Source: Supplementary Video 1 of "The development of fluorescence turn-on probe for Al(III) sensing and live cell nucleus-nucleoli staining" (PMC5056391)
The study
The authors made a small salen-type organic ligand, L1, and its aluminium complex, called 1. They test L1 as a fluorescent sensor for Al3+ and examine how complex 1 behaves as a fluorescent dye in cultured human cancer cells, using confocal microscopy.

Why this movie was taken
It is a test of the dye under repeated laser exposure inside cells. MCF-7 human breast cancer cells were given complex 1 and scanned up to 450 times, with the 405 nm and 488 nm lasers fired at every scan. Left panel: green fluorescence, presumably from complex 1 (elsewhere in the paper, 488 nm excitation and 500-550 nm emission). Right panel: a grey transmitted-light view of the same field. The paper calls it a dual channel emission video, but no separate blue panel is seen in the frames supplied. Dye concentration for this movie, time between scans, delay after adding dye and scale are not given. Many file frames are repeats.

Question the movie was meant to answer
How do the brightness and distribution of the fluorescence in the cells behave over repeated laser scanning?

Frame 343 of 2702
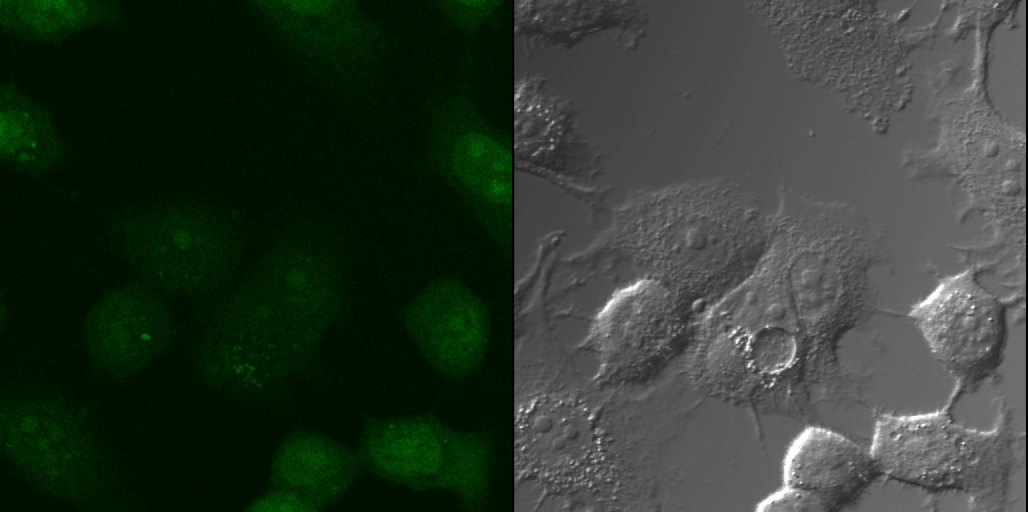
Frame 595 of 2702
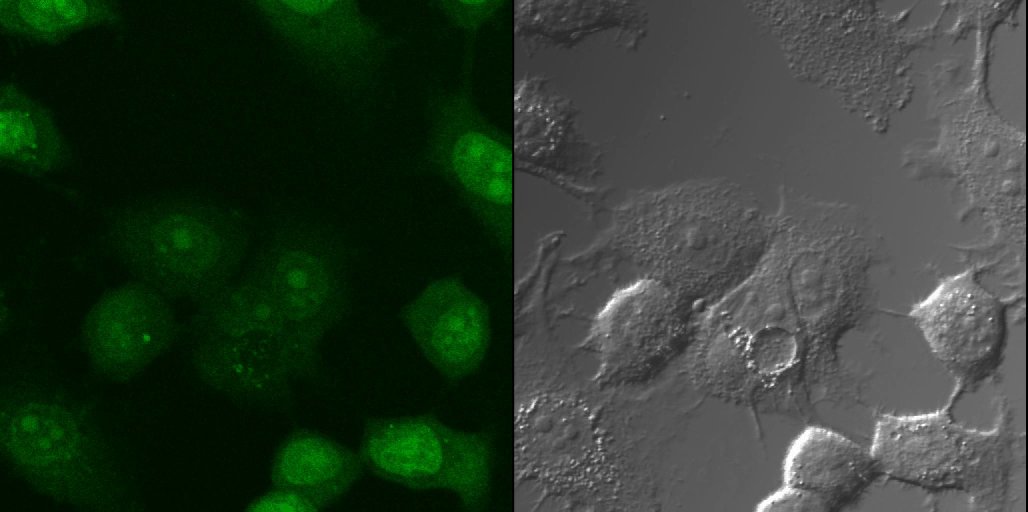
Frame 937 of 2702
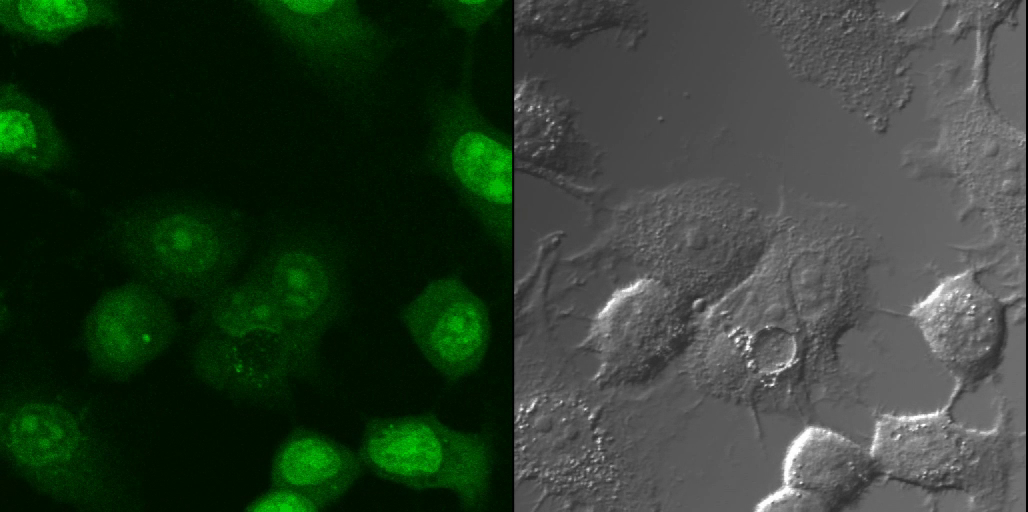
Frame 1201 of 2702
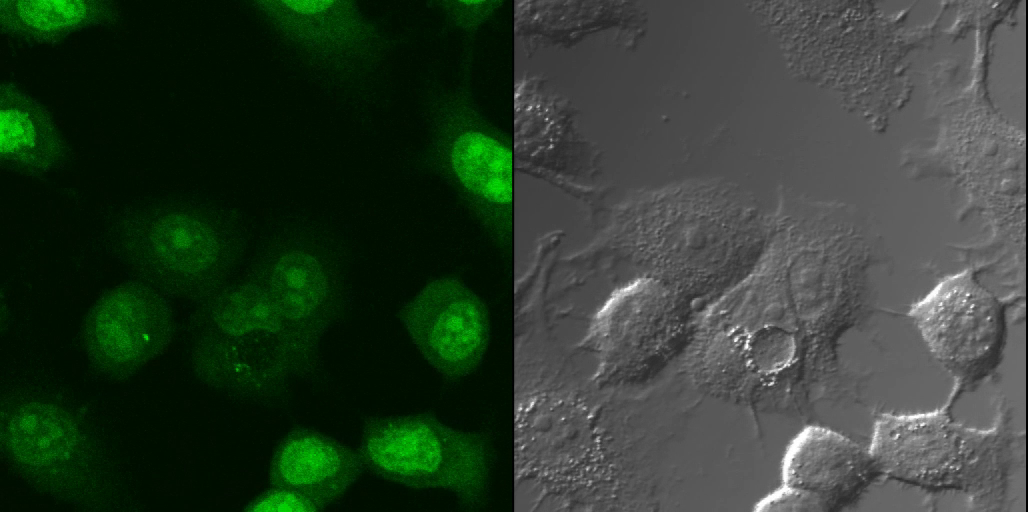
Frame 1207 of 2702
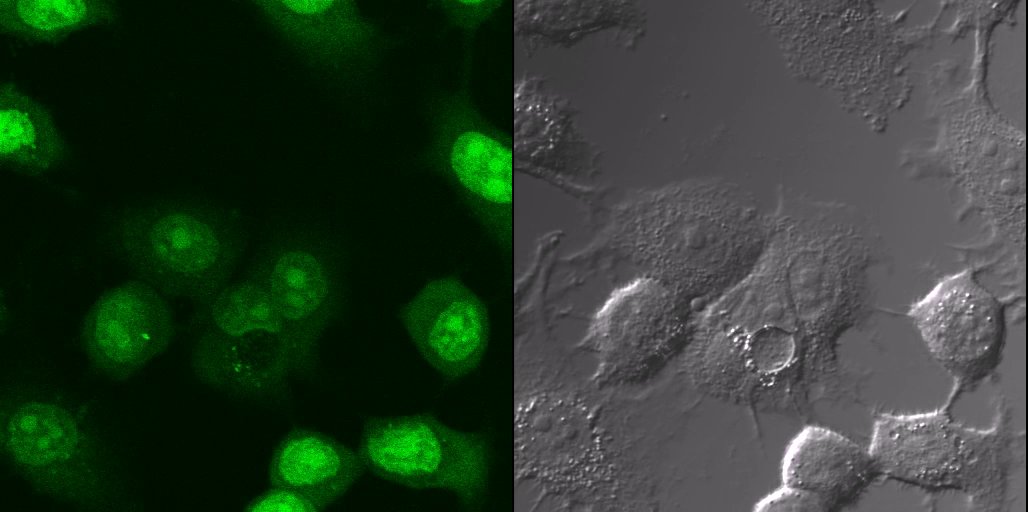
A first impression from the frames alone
Dye signal shifts from nearly even to strongly nuclear and nucleolar while the cells are being scanned. Seen: nucleus and cytoplasm are almost equal at frame 1, both dim, then nuclear signal climbs to 2.2 to 3.1 times its start within the first recording (earlier notes), with nucleoli brightest. The cytoplasm gains less, so a uniform gain change does not explain it. A dye tested for photostability would be expected to hold or fade, not to change compartment. Inference: light-driven release from cytoplasmic sites, falling mitochondrial potential, photoconversion to a nucleus-binding product, ligand or metal exchange of the aluminium complex in cells, or simply slow uptake that would occur in the dark.

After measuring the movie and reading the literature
Dye fades, then accumulates in nuclei during photostability test
In a movie used to show that a nuclear dye does not bleach, all nine measured cells first lose about a third of their nuclear signal and then gain several-fold, mostly in the nuclei; continued dye loading is the likeliest cause, but no unscanned cells were filmed to test whether the laser contributes.

The test that would decide cause, an unscanned field at equal time after dye, was not filmed. What follows is one field of one movie; cause is inferred.

This movie was offered as evidence that aluminium complex 1 does not bleach in cells. The first reader saw dye becoming strongly nuclear instead. That core is real. In nine of nine measured nuclei, signal rose 2.1-2.9 fold before the file's join, perinuclear cytoplasm 1.4-2.0 fold, and the median nucleus/cytoplasm ratio went from 2.33 to 3.05. A slow instrument wave runs through the file, but at equal phases of it the ratio still rises in nine of nine.

Three corrections. Nuclei were already 1.5-3.8 times brighter than cytoplasm at frame 1. There is no move towards nucleoli within nuclei: their contrast falls in the four flat cells and barely changes in the other five. And all nine cells first fade, nuclei to 0.60-0.69 of their start, with troughs at frames 131-191, before climbing. 'No obvious photobleaching' therefore overlooks an early loss hidden by later gain.

Two recordings are joined between frames 1201 and 1206. There nuclei step up 17-23% and cytoplasm 7-13%. Nuclei then fade under renewed scanning but stay 7-14% higher, nine of nine, while cytoplasm nearly returns. At matched brightness, nuclear pixels gain more than cytoplasmic ones. Against ordinary moments as a null this is clear in two brightness bins and marginal in a third, and only five of nine cells could be tested singly. Very dim pixels fell and some cytoplasmic spots did not rise, so recording settings or encoding probably contribute. I infer a pause in which dye loaded or recovered.

The best reading is ordinary continued loading of a nucleic-acid stain opposed by bleaching, about 55%. Added signal keeps the existing nucleolar pattern in the four flat cells, staining is only 5-10 minutes, and the paper reports nuclear confinement within 10 minutes of adding Al3+ to L1-treated cells. Against it, constant influx would level off, whereas the gain lags and continues. Light-assisted entry stays open at about one in four. Photoconversion is less likely, because scanning first dims the stain.

Figures 2-7 do not plot this time course. Fig. S21 may, but its file is not supplied. The nearest published logic is replenishment with overshoot in lipid droplets (PMC11672300). The value is a caution: dye loading and photostability are mixed in this test.

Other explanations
1. Light-driven entry or release (membrane damage, lost mitochondrial potential): about 25%, alone or on top of loading. For: lag, accelerating rise, light in every scan. Against: visible blebs appear only from about frame 1850; the join gives gain followed by loss under renewed scanning. Not excluded, since its deciding test cannot be run.
2. Photoconversion or photoenhancement of bound dye: about 8%. For: 405 nm in every scan; thioflavin-T does this. Against: scanning first dims the stain in 9 of 9 cells. Hoechst carry-over giving a green photoproduct is disfavoured since the 1+ to 3+ forms bind RNA very weakly, whereas added signal here is nucleolus-bright; its most protonated form does stain nucleoli.
3. Reversible dark-state recovery alone: about 3%. Could explain part of the join, not x3.25-6.07 by the end.
4. Gain, focus or display artefact as main cause: about 5%. Against: 9 of 9 at equal wave phase, and unequal compartments at matched brightness. Some axial drift towards nuclear mid-planes may add contrast. For the JOIN alone, a settings or encoding contribution is likely.
5. Ligand or metal exchange: about 4%, untestable here.

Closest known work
Nearest opened: PMC11672300 (passages). Lipid-droplet probes are replenished from an outside pool; one fell about 20% under laser and recovered to about 125% of start, attributed to fresh dye entry, possibly aided by laser stress. Same fade-then-overshoot logic; differs in organelle, dye and seconds timescale. What is left as new is only this dye, nuclei, and a several-fold overshoot over hundreds of scans.
PMC5056391 (source, opened): same dye, nuclear confinement within 10 min, not described in this video.
PMC11496653 (passages opened): thioflavin-T, a nucleolar stain, is brightened for 488 nm by 405 nm light in fixed tissue; photochemical and lasting days.
PMC4246133 (passages opened): Hoechst 33258 photoconverts to a green form.
PMC5892405 (passages opened): another aluminium salen complex moves from Golgi to lysosomes in about 24-30 min.
PMC6013783, PMC10711558 (search abstracts only, a check, not opened): ruthenium DNA dyes whose uptake or location changes without light.

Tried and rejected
Plain uniform gain change at the join: rejected, though one of three bins only just exceeds its null. Slow instrument wave as cause of the N/C rise: rejected at equal phase, 9 of 9. Saturation: absent before frame 1426 sample. Lateral drift: too small. 'Nearly even at frame 1' and 'shift to nucleoli': rejected. Blebbing as trigger: rise starts over 1500 frames before visible blebs. Eight literature searches found no report of light-driven nuclear loading of this complex, which is weak evidence of absence. Not run: a full uptake-bleaching fit, because scan interval and gap length are unknown.

